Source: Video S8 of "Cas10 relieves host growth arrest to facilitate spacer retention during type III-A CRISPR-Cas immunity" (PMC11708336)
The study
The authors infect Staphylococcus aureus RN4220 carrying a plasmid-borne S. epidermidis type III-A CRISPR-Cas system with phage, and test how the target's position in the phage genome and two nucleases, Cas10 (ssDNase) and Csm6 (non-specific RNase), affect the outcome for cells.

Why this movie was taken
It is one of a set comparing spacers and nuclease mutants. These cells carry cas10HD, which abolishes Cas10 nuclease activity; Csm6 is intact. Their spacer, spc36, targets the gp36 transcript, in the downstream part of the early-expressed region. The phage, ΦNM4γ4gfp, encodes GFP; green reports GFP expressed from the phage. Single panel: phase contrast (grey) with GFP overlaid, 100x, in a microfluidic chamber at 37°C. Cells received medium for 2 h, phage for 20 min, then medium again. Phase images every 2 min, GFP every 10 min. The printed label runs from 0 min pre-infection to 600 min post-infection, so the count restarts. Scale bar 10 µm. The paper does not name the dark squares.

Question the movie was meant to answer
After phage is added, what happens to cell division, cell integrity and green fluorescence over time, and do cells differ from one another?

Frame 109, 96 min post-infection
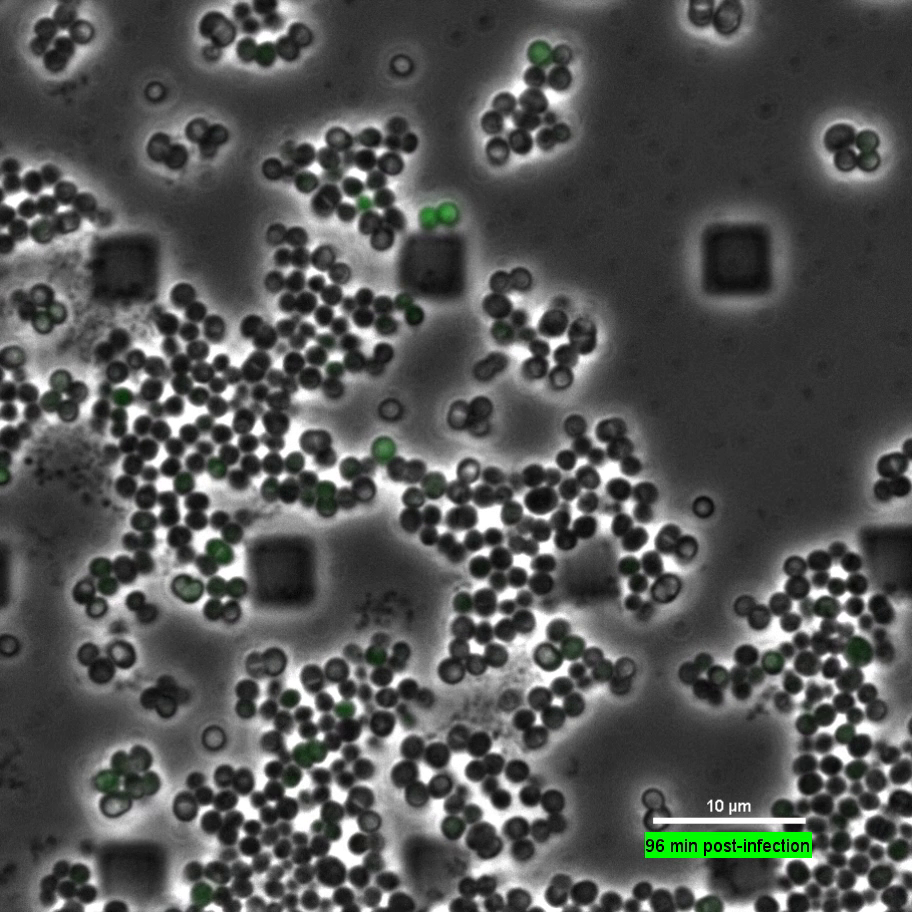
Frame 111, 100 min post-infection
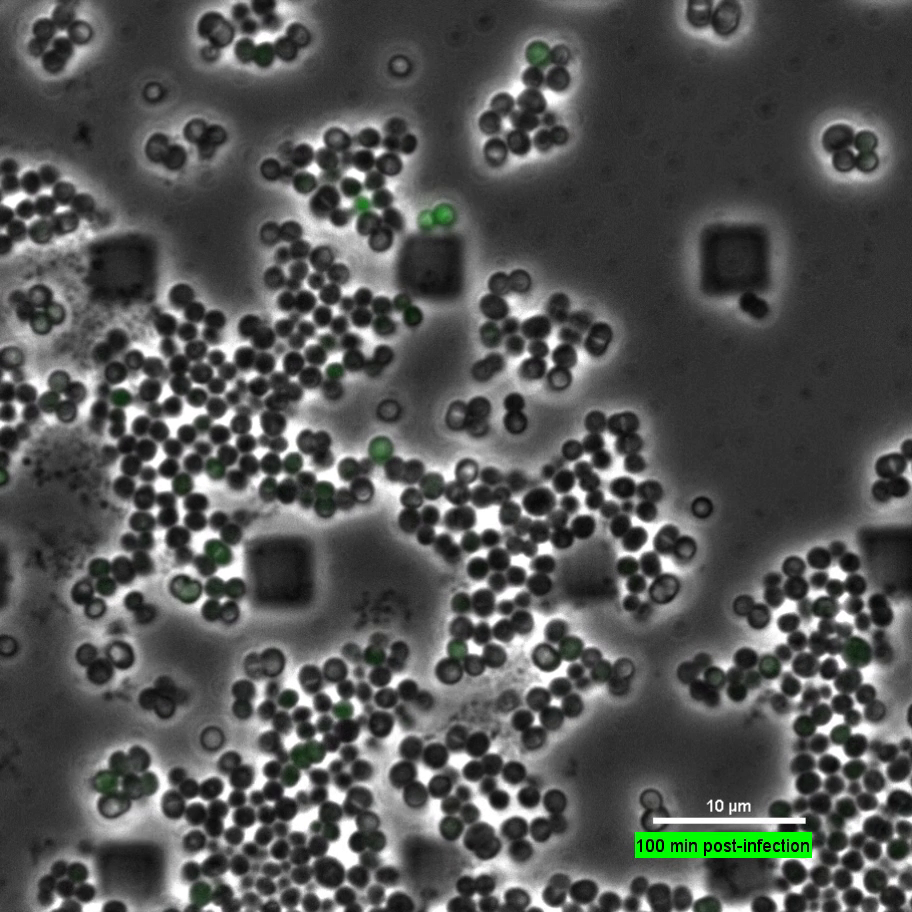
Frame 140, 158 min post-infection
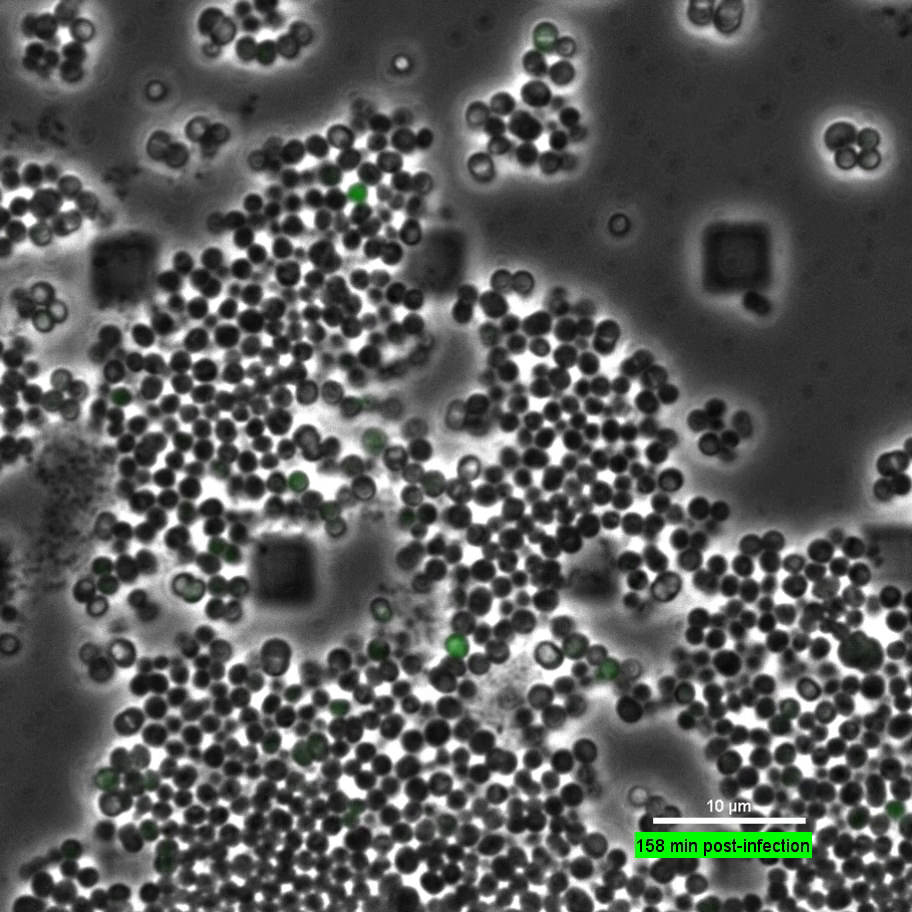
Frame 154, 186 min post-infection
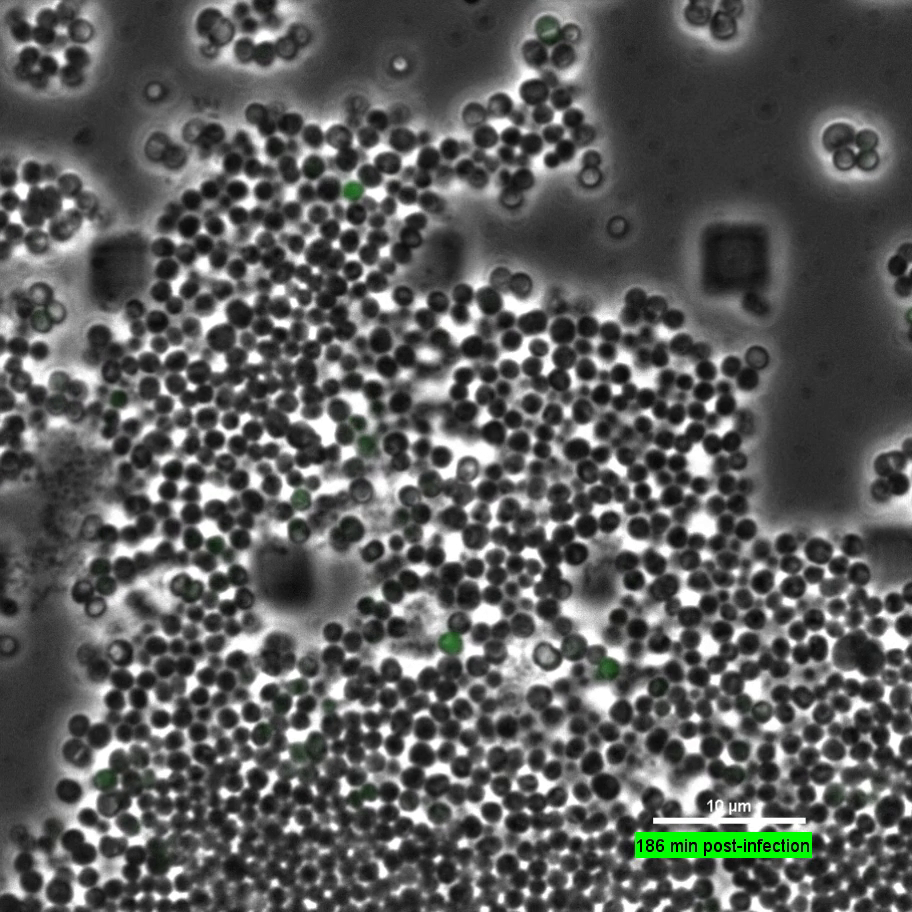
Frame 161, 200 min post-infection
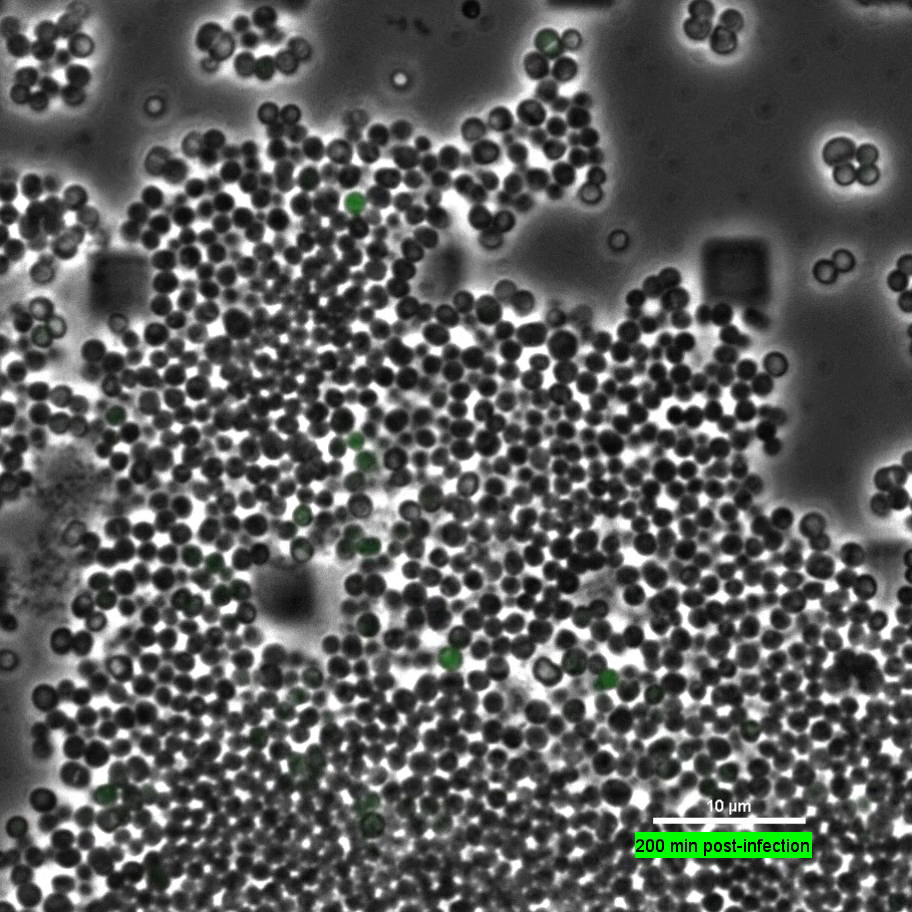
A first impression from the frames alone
GFP-positive cells have opposite fates: one pair lyses, one swollen coccus divides into several cells. The pair loses its outlines between about 98 and 104 min and leaves small remnants. The swollen coccus reaches several times its neighbours' area, loses its GFP, becomes lobed from about 146 min and separates into large cells by about 200-218 min. GFP therefore reports phage expression but does not predict death. Inference: phage dose, or how early Csm6 engages relative to the lytic programme, may decide the outcome.

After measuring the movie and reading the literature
Some phage-lit bacteria burst; one swells, then divides
Of 18 bacteria glowing with a phage's green protein at 80 minutes, the two brightest (one pair) burst, most simply persisted, and one swelled at least threefold, lost its glow and split into several bodies.

Both named events are real, but they are two ends of a range. Of 18 green cells followed from 80 min, 2 lysed, 1 swelled and partitioned, 2 divided at ordinary size, 11 persisted without clear division, and 2 were unresolved.

The pair above the pillar arose from one coccus, turned green by 40 min after phage, peaked near 80 min and lost its phase outlines between 100 and 104 min. Green seen over the ghosts until 108 min is a held image, since GFP is renewed every fifth frame.

The other cell was a round coccus of about 1.3 um2. It reached 4.4 um2 by 146 min and over 6 um2 by 190 min while its total green fell from about 11,500 to a few hundred units, so dilution alone is not the cause. It became lobed, then separated into several bodies by 204-220 min. Its single outline before lobing argues against a pile of cells. Whether the daughters were viable was not tested.

The contrast is not between equals: the pair was about 3.5 times brighter. Against a view that brightness is irrelevant, the two brightest of the 18 cells at 80 min are the two that lysed. Two cells that became as bright later stayed intact to 200-210 min. Early or steep expression may mark lysis, but the evidence is one sister pair.

In the wild-type spc36 movie, green cells enlarge as a group (median 1.12 to 1.80 um2) and one large green body partitions. In the present movie the green group does not enlarge (1.33 to 1.21 um2), and neither do spc47 or dcsm6 spc36 cells. Swelling is thus an exception here, and early phage genes alone do not produce it.

The tentative account is a temporary division block with continued growth. A related phage's Gp11 can do this in S. aureus, and a host SOS block is a rival. Neither was tested, nor were phage dose and Csm6 timing.

The source paper already reports, for sorted spc47 cells, mixed fates, GFP loss before division, and no link of GFP to regrowth in cas10HD. Of this movie it says dim, uneven green and stopped growth; Fig 3 and Fig S3 add nothing on these events. What is left is the swelling route, visible in Fig 1F but undescribed in the passages read.

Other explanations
1. Early, strong phage expression marks the cells that lyse: alive, about 50%. The two brightest of the 18 at 80 min (86 and 85; next 48) are the two that lysed. Against: two cells that reached 86-89 later, at about 120-160 min, (360,204) and (457,649), were intact at 200-210 min. So onset or slope may matter; n is one sister pair.
2. Host SOS division block (SosA): about 25%, known in S. aureus (abstract); not separable here.
3. Overlapping cells: about 7%; one outline grows smoothly. A touching small cell may inflate late areas.
4. Neighbour or held green: about 5% for the coccus, green fills it at successive updates; true for the green ghosts of the pair.
5. Escaper phage or defective CRISPR plasmid in the pair: open; the pair was one sister doublet that divided once in 2 h before phage.
6. Mechanical loss or lysis from without: less likely; GFP rose for about 40 min first and remnants stayed in place.

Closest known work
Nearest, PMC11708336 (source, opened): sorted green spc47 cells regrow or not, some lose GFP then divide; it does not, in passages read, describe lysis of bright cas10HD spc36 cells or giant cells that partition. What is left as new is only that swelling route, seen in one cell here and one in S2.
PMC11237401 (opened, passages): PhiNM1 Gp11 enlarges S. aureus with misplaced septa; overexpression, no CRISPR, no recovery.
Abstract only: PMC6851548 (SosA blocks division after DNA damage); PMC10561596 (single-cell CRISPR clearance variability, E. coli); PMC12409350 (growth delay and SOS despite CRISPR, P. aeruginosa); PMC10888962 (preprint of the source).

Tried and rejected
Nearest-label tracking of the coccus jumped to other cells; replaced by checked positions. A large-object detector found mostly pillars and missed the swollen cell, so its negatives are void. The later area measure finds the cell (5.1 um2, frame 141), but its large-cell fractions include pillars and clumps, so only GFP-positive medians are used. A claim that spc36 cells in general swell was dropped: the group in this movie does not enlarge. A claim that brightness is irrelevant to fate was dropped after a check. The search for a PhiNM4 Gp11 homologue found nothing specific. The paper text assigns dcsm6 spc36 to video 6 but the file list to S5; the file label was used.

